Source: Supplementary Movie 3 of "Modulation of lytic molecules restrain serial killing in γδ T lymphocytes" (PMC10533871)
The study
The authors expand Vγ9Vδ2 T cells from human blood with zoledronate and IL2, confine them with tumour cells in microwells, and follow single-cell encounters by time-lapse microscopy.

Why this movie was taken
It examines encounters that could not be readily assigned to one of the two pathways the reporter distinguishes. Targets are A498 kidney carcinoma cells with a dual reporter (A498GBDR): mCherry (red) reports granzyme B activity, GFP (green) caspase-8 activity downstream of death receptors; overlap looks yellow. Uncleaved, both are kept in the cytosol and out of the nucleus; cleavage lets the matching colour enter the nucleus. γδ T cells are unlabelled. Three rows (a, b, c) show separate examples, played one after another; left brightfield, right fluorescence. The printed row labels are the authors' categories. Hexagonal wells, probably the 80 µm wide ones; the assay was imaged every 3 min, 10x wide-field. Each row has a clock starting at 00:00:00; playback is slowed in places. Expansion day and HMBPP treatment are not stated.

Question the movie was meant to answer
In each example, what happens to the target cell's shape and to the location of each reporter colour, and how quickly?

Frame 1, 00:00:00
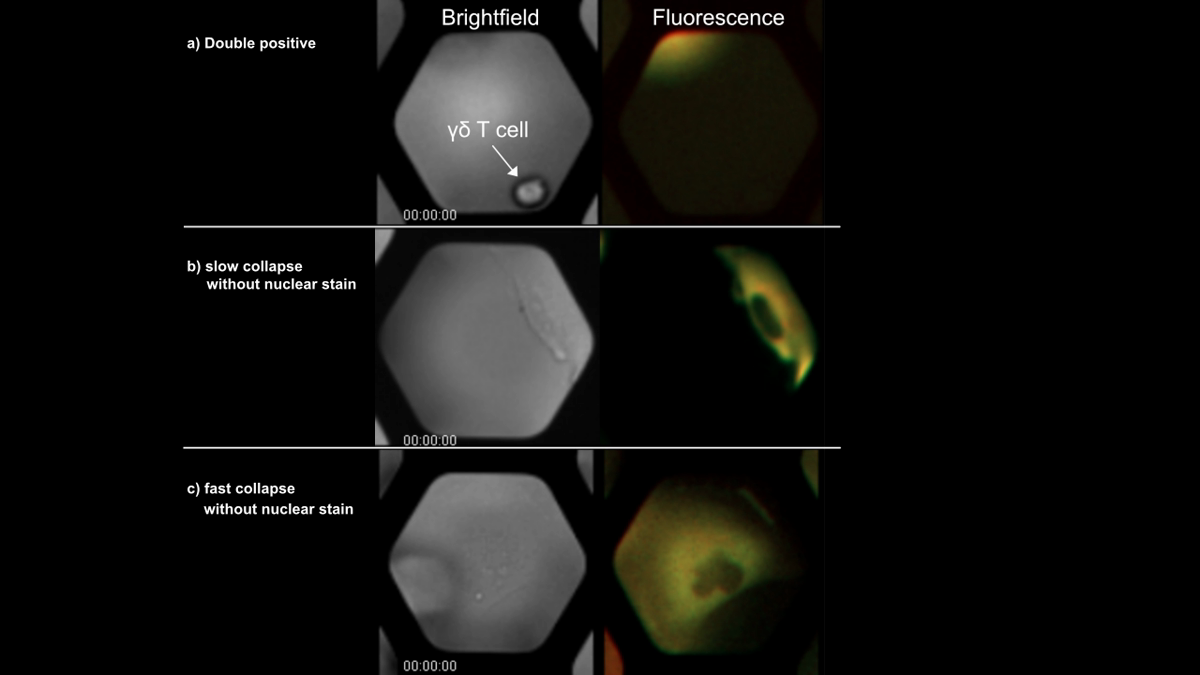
Each microwell confines an A498 kidney carcinoma cell, so that a Vγ9Vδ2 T cell sharing the well can meet it repeatedly. From other work, such T cells kill by two main routes. They can form a synapse and release perforin and granzymes, with perforin letting granzyme B into the target's cytosol, or they can present ligands such as FasL or TRAIL, which engage death receptors and activate caspase-8. The target carries a sensor for each: granzyme B cleavage frees mCherry to enter the nucleus, and caspase-8 cleavage frees GFP. The movie asks what happens when a target shows both signals, or collapses with neither in its nucleus.

At the start, the targets in b and c are alive-looking and uncleaved. Both cells are spread and adherent, b elongated along the wall and c flattened over much of its well, and their nuclei stand out as dark gaps in cytosol holding both reporters, so neither protease has detectably acted. In a, the target sits against the wall at one corner, blurred enough that its nucleus cannot be resolved, so its reporter state is uncertain. The rounded γδ T cell lies across that well, not touching it, so no killing contact is under way there. I cannot confidently identify a T cell in b or c.

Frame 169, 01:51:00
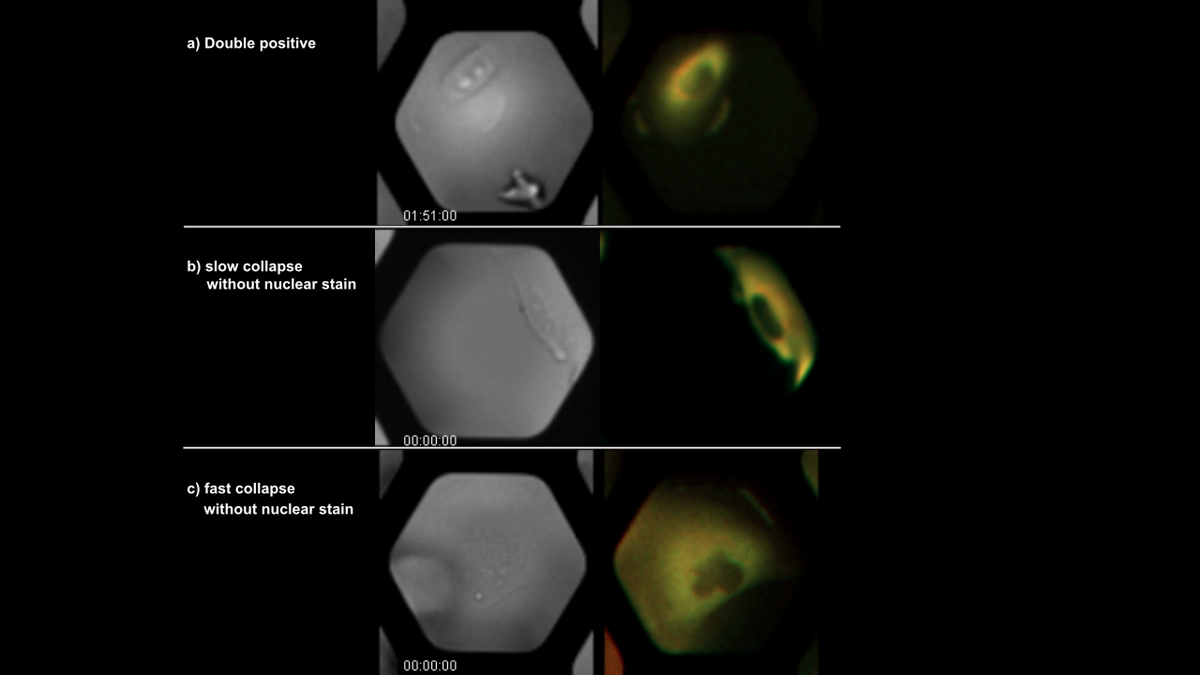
The target in a is healthy and motile, and no killing has begun. It draws into a compact, bright body at the wall by about 24 min, then comes down onto the well floor and spreads, pushing out a broad thin lamella by 51 min. By 01:51 its body has moved off the wall, with thin reporter-filled edges reaching well beyond it. This is probably actin-driven protrusion anchored by new adhesions, which a dying cell could not sustain. Its flattening also settles the earlier uncertainty: the nucleus now shows as a dark gap in cytosol holding both reporters, so neither granzyme B nor caspase-8 has detectably acted.

The γδ T cell patrols the opposite side of the well, moving along the wall and back while switching between a rounded form and a ruffled one with several protrusions. It is probably searching, and I see no contact with the target. Rows b and c have not started; their clocks still read zero.

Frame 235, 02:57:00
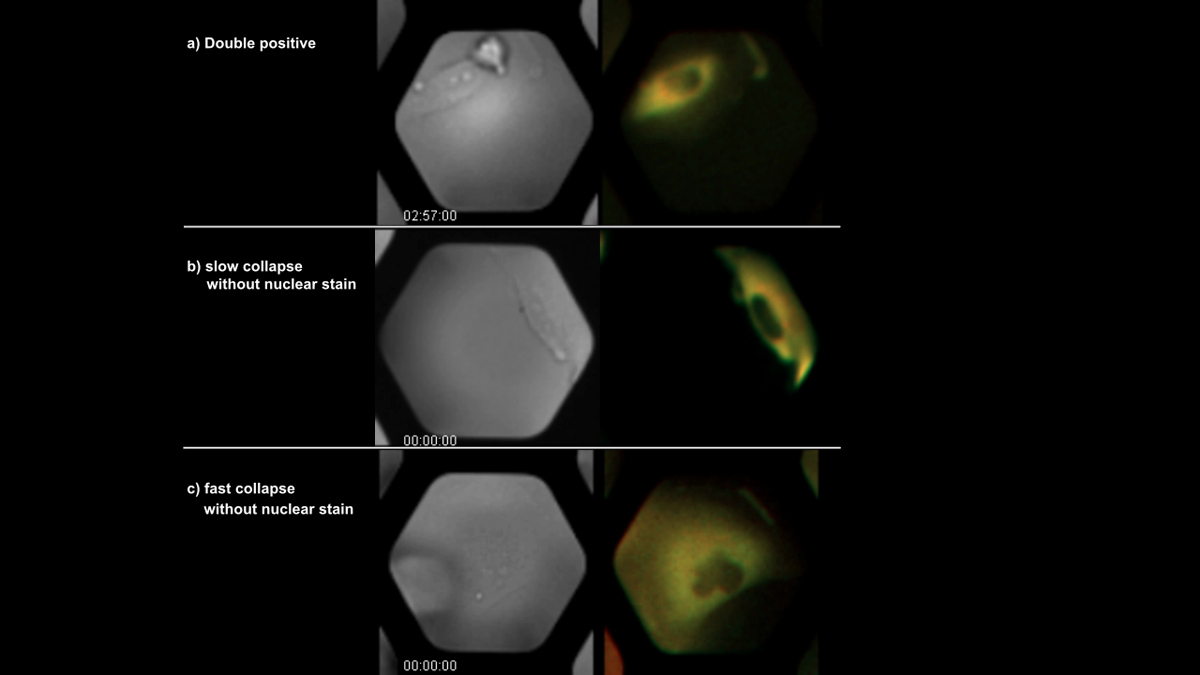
The γδ T cell in a has found its target and slowed down, so the first encounter is under way. It wandered near the far wall until 02:24, then crossed more than half the well by 02:36, a net speed of about 4 µm/min if the well is 80 µm wide. It passes close to the target's reporter-filled far edge at about 02:33 and by 02:39 to 02:42 lies over or against the thin lamella. To 02:57 it makes little net progress there, but stays irregular, with a knobbed protrusion. In other work, T cells slow this way when receptors such as the γδ TCR or NKG2D engage a target. The lack of rounding suggests that it is still probing, and the frames cannot show a synapse or granule release.

The target is still intact. It pulled its broad central lamella back by 02:45 and then elongated along the wall, but its edges were already extending and retracting before the T cell arrived, so this need not be a response. Its nucleus stays dark to both reporters, so neither granzyme B nor caspase-8 cleavage is detectable yet. Rows b and c have not started.

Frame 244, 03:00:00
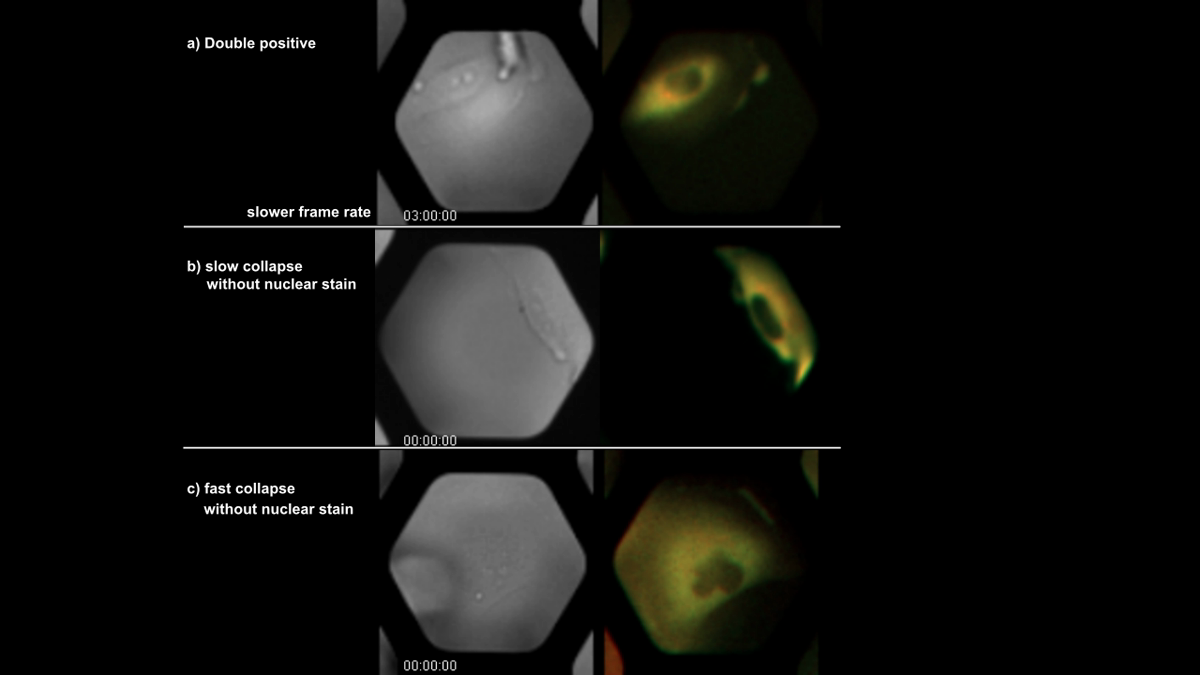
The γδ T cell in a is still engaging the target, but it has not settled into a fixed stop. In 3 min it changes from an irregular body into a narrow column running inward from the wall, with a bright rounded tip. It also shifts roughly 7 µm away from the target's body, assuming an 80 µm well. The T cell is probably still crawling over and probing the target's thin lamella, which lies between the target's body and its far reporter-filled edge.

That lamella is alive and remodelling. A faint curved margin now shows past the T cell's tip, with a new reporter-filled patch along it, while the far edge shortens from a strip into a blob. This probably reflects protrusion and retraction like that seen before contact, rather than injury. The target's body keeps its shape and its nucleus remains dark, so neither protease has detectably acted. Rows b and c have not started.

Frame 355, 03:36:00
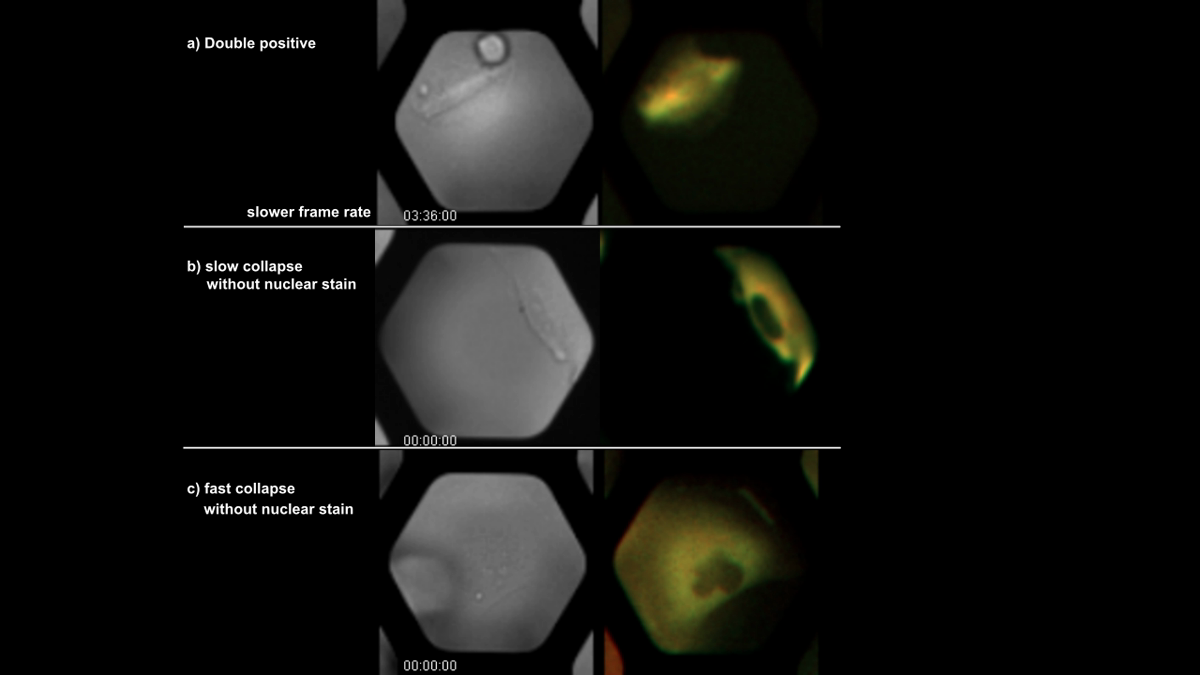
The target in a is now dying: both reporters enter its nucleus together, probably because both proteases have become active. Its nucleus is a clear dark gap to 03:21. From 03:24 the gap fades in both channels in parallel, is faint at 03:30 and is no longer clear at 03:36, when both reach almost nine-tenths of the surrounding cytosol. That is about 45 to 50 min after the T cell reached the lamella. Thickening alone does not explain this, since cytosolic brightness barely changes to 03:33.

The γδ T cell is round by 03:06 and stays against the wall beside the target, a lasting stop that fits sustained engagement. From 03:27 it lies in a new reporter-free notch, so it is probably pressing into the target. The far lamella has lost its bright rim by about 03:09, and by 03:36 the body shortens and thickens, probably through actomyosin contraction and lost adhesion.

One T cell could use both routes. Granzyme B might instead activate caspase-8, although in NK-attacked HeLa cells the caspase-8 signal needed the death receptor CD95 (PMC6092488). A third possibility is a leaky nuclear envelope, which would admit both reporters uncut; neither becomes brighter in the nucleus than in the cytosol. Rows b and c have not started.

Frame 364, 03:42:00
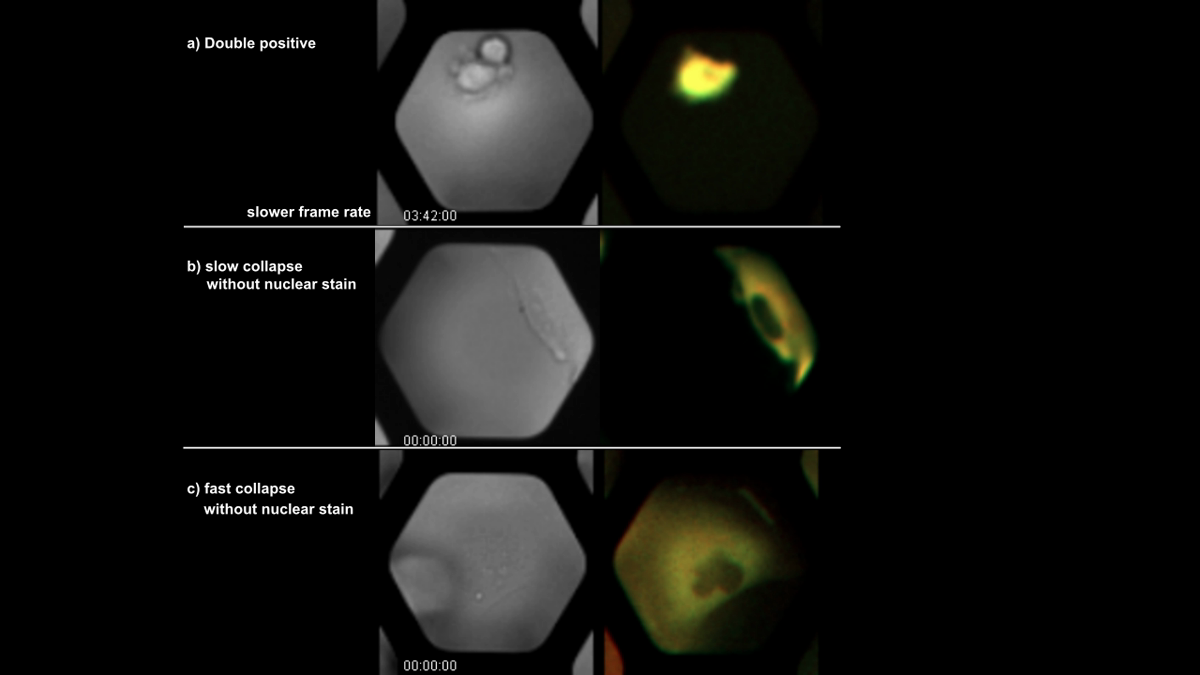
The target in a has gone from dying to full collapse, in what looks like the execution phase of apoptosis. In 6 min its length falls by about half, from nearly 50 to 25 µm if the well is 80 µm wide, and by 03:42 it is a rounded body ringed by blebs. In other apoptotic cells, caspase cleavage of ROCK1 is needed for forceful contraction and blebbing (PMC8087448), as actomyosin tears the membrane from its cortex. That probably happens here.

The end farthest from the γδ T cell draws in first, while the end beside it stays put, so the target collapses toward its killer. The T cell stays round, in a reporter-free notch at the target's edge, which fits continued attachment.

The target stays brightly filled with both reporters, so its membrane has probably not ruptured. Much of the brightening comes from thickening, so nuclear location can no longer be read. The earlier filling shows that both reporters reached the nucleus before collapse, by cleavage or through a leaky envelope. Rows b and c have not started.

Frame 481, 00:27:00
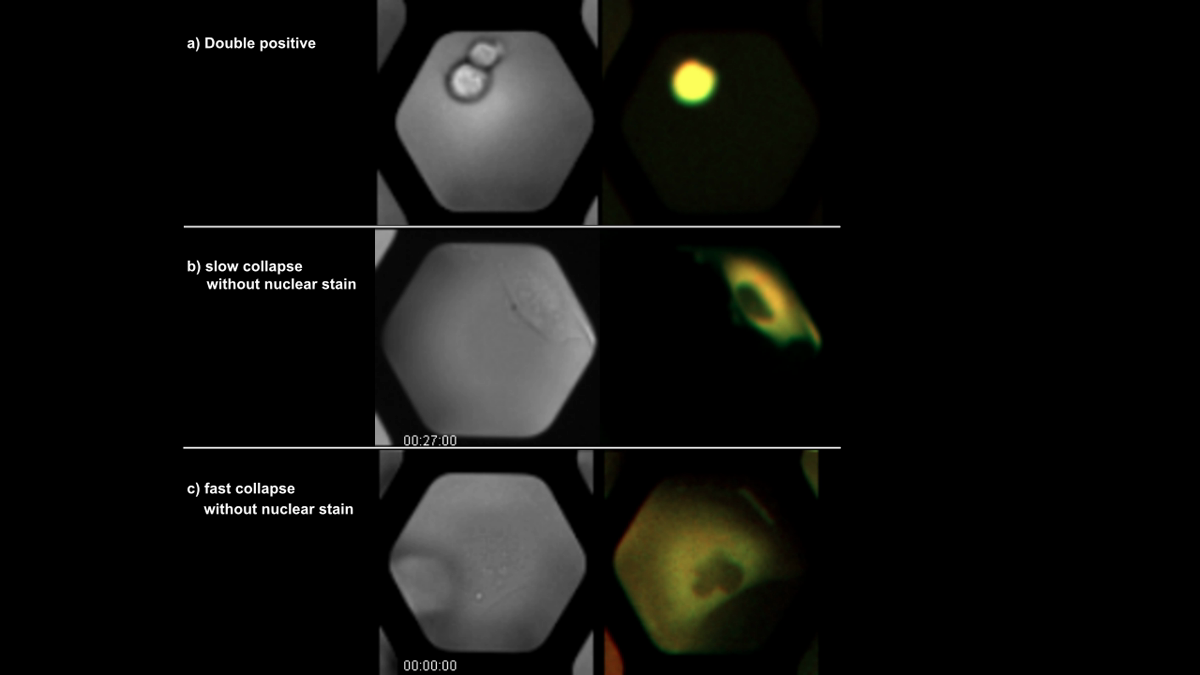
The target in a has finished contracting. Its blebs smooth away between 03:42 and about 04:00, and by 04:12 it is a compact sphere, about 17 µm across if the well is 80 µm wide. The contractile force has probably spent itself once the cell lost its adhesions. It keeps bright mCherry and GFP to at least 04:30, so its membrane has not grossly ruptured, although saturation could hide slow leakage. This fits apoptosis better than rapid lysis.

The γδ T cell is still touching the corpse but is becoming motile again. The reporter-free notch fills out as the target rounds, and from 04:21 the T cell elongates and pushes a protrusion away from the contact, probably the start of disengagement.

Row b has now started, and its target is remodelling without detectable killing. By 00:27 it has pulled in its tail near the corner, broadened, and extended a thin process along the adjoining wall. Its nucleus remains dark to both reporters, and I see no clear T cell.

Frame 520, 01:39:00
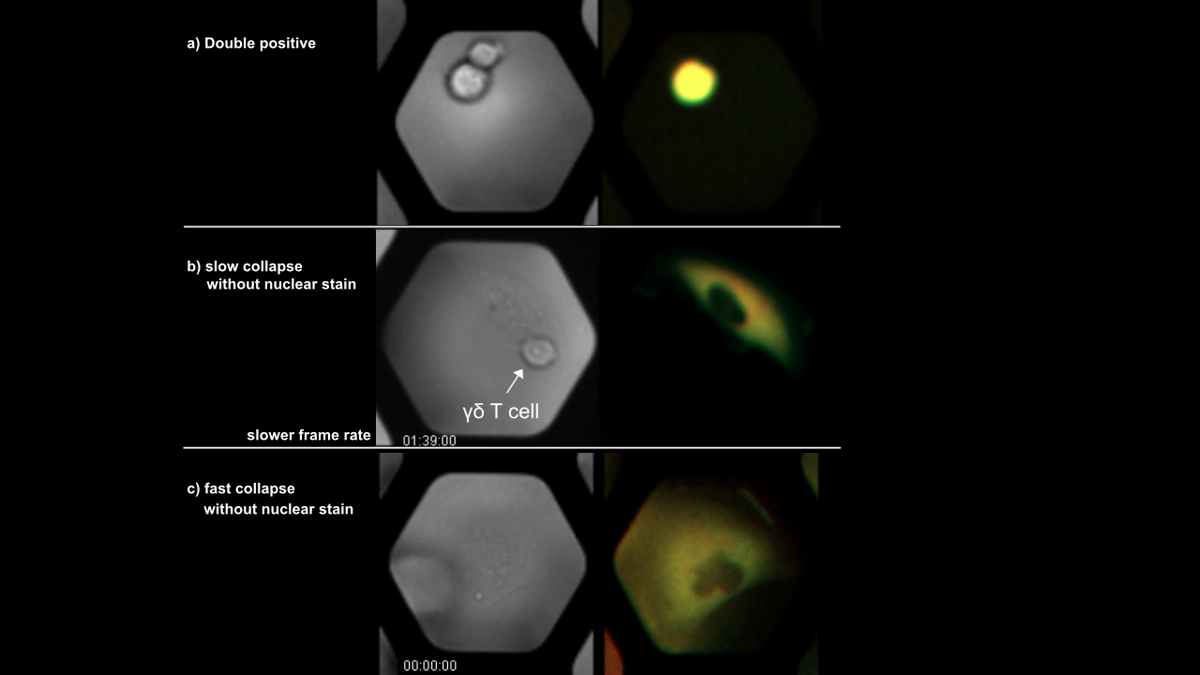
A γδ T cell has now reached the target in b, so the encounter begins here. None is visible in the well through 01:21. At 01:30 a blurred, out-of-focus body appears over the corner, at 01:36 a sharp, elongated cell lies there, and 3 min later it has rounded up about 5 µm further inward, at the target's inner margin. It therefore probably crawled in over the wall or came down from above the focal plane. Matching the two channels puts it touching or slightly overlapping the target's edge, but rounding over one interval does not establish a synapse.

The target is healthy. Before the T cell appeared, it withdrew its wall-hugging edge by 00:51 and stretched into a crescent with a fairly straight free edge, probably taut between adhesions at its two ends, while thin processes extended and retracted. It keeps this shape at 01:39, and its nucleus still excludes both reporters, so neither granzyme B nor caspase-8 has detectably acted. Any collapse from here can be timed against this arrival.

Row a is held on its last image, and c has not started.

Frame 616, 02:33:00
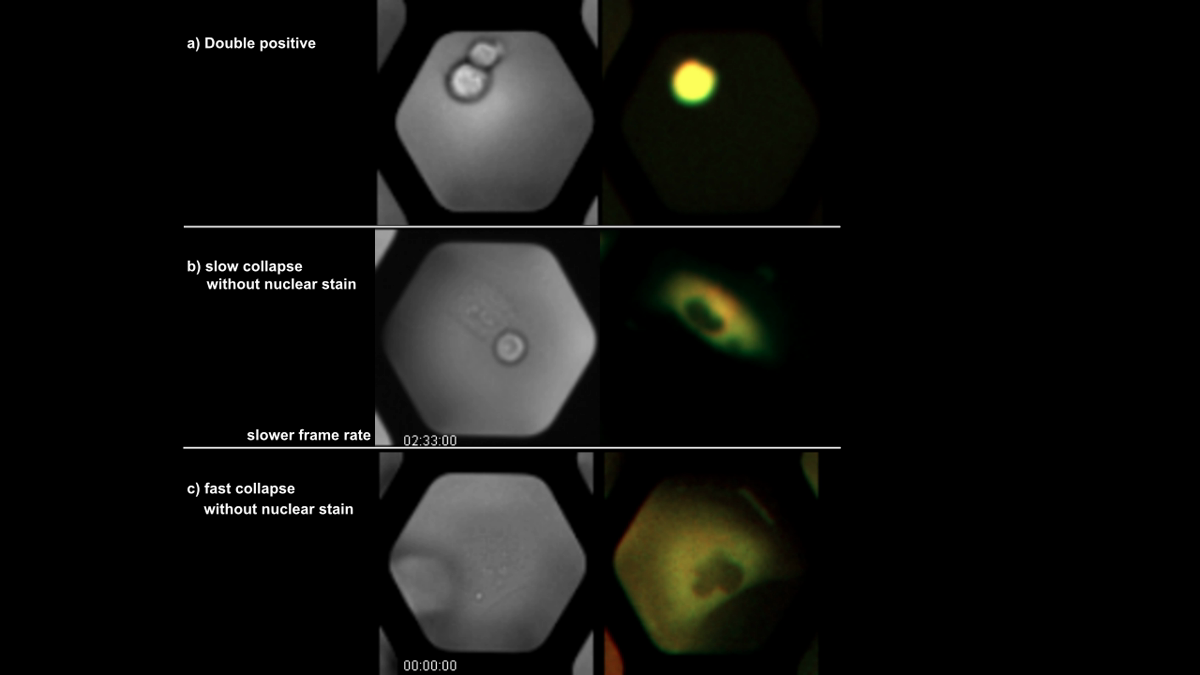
The γδ T cell in b is holding a sustained contact while its target slowly draws in, with no clear granzyme B or caspase-8 cleavage. It rounds up fully by about 02:00 and stays at the target's inner margin. By 02:33 the T cell and the target's nucleus have both shifted about 11 µm broadly the same way, away from the nearby corner (if the well is 80 µm wide). That shared movement supports attachment better than the rounding did.

The target shortens gradually by about a fifth, and its pointed end near the T cell blunts. Thin processes keep extending and retracting as late as 02:27, so the target is still protruding 48 min into the contact; little is left of them 6 min later. Actomyosin tension is probably outpacing weakening adhesions. This could begin the collapse, but ordinary retraction also fits, since the target was remodelling before contact and shows no blebs.

The nucleus still excludes both reporters 54 min after the T cell arrived, by which time a's had filled. Either the proteases are inactive or their activity is below detection.

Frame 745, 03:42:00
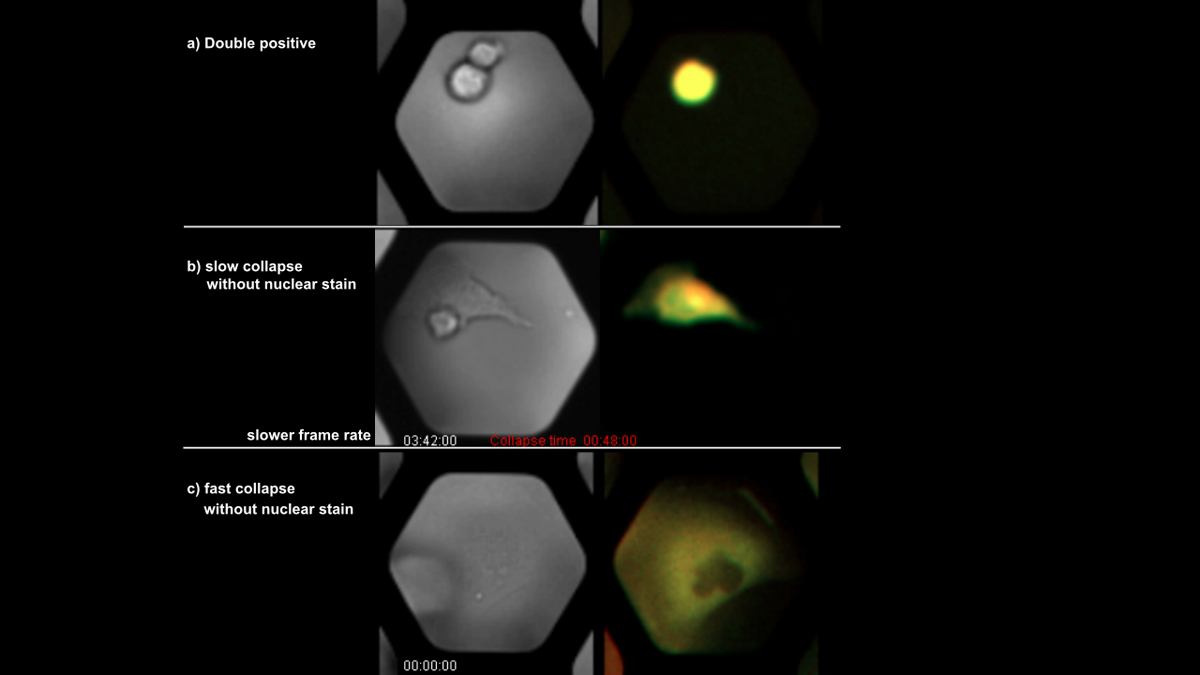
The γδ T cell in b presses into the target, both reporters seep into the target's nucleus, and a slow collapse follows. A round, reporter-free hole opens in the target's cytosol exactly where the T cell lies, faint at 02:42 and sharp by 02:48, so the T cell is probably indenting the target or displacing its cytoplasm. The target meanwhile re-spreads thin edges, widest at about 03:06 to 03:09, so its drawing-in by 02:33 was reversible. After about 03:21 it contracts into a brighter, tapered body, without blebs.

The nuclear gap fills first, while the target is still flat. From 02:42 to 03:18 mCherry over the nucleus climbs from under a fifth to about 0.7 of the surrounding cytosol, and GFP from about a third to 0.85; by 03:39 both match it. Thickening or defocus cannot easily explain this, since total fluorescence stays steady to 03:18 and the T cell's hole stays dark. Neither reporter clearly overtakes the cytosol, which may be why the authors call it "without nuclear stain". The parallel rise suggests a leaky nuclear envelope, known from perforin-dependent T cell attack (PMC8410835) and from apoptosis (PMC7184752). Cleavage by both proteases also fits. The authors' collapse clock starts at 02:54, during this filling.

From 03:30 to 03:42 the T cell becomes irregular and crawls roughly 20 µm (assuming an 80 µm well) along the target's free edge, apparently still touching it. Row c has not started.

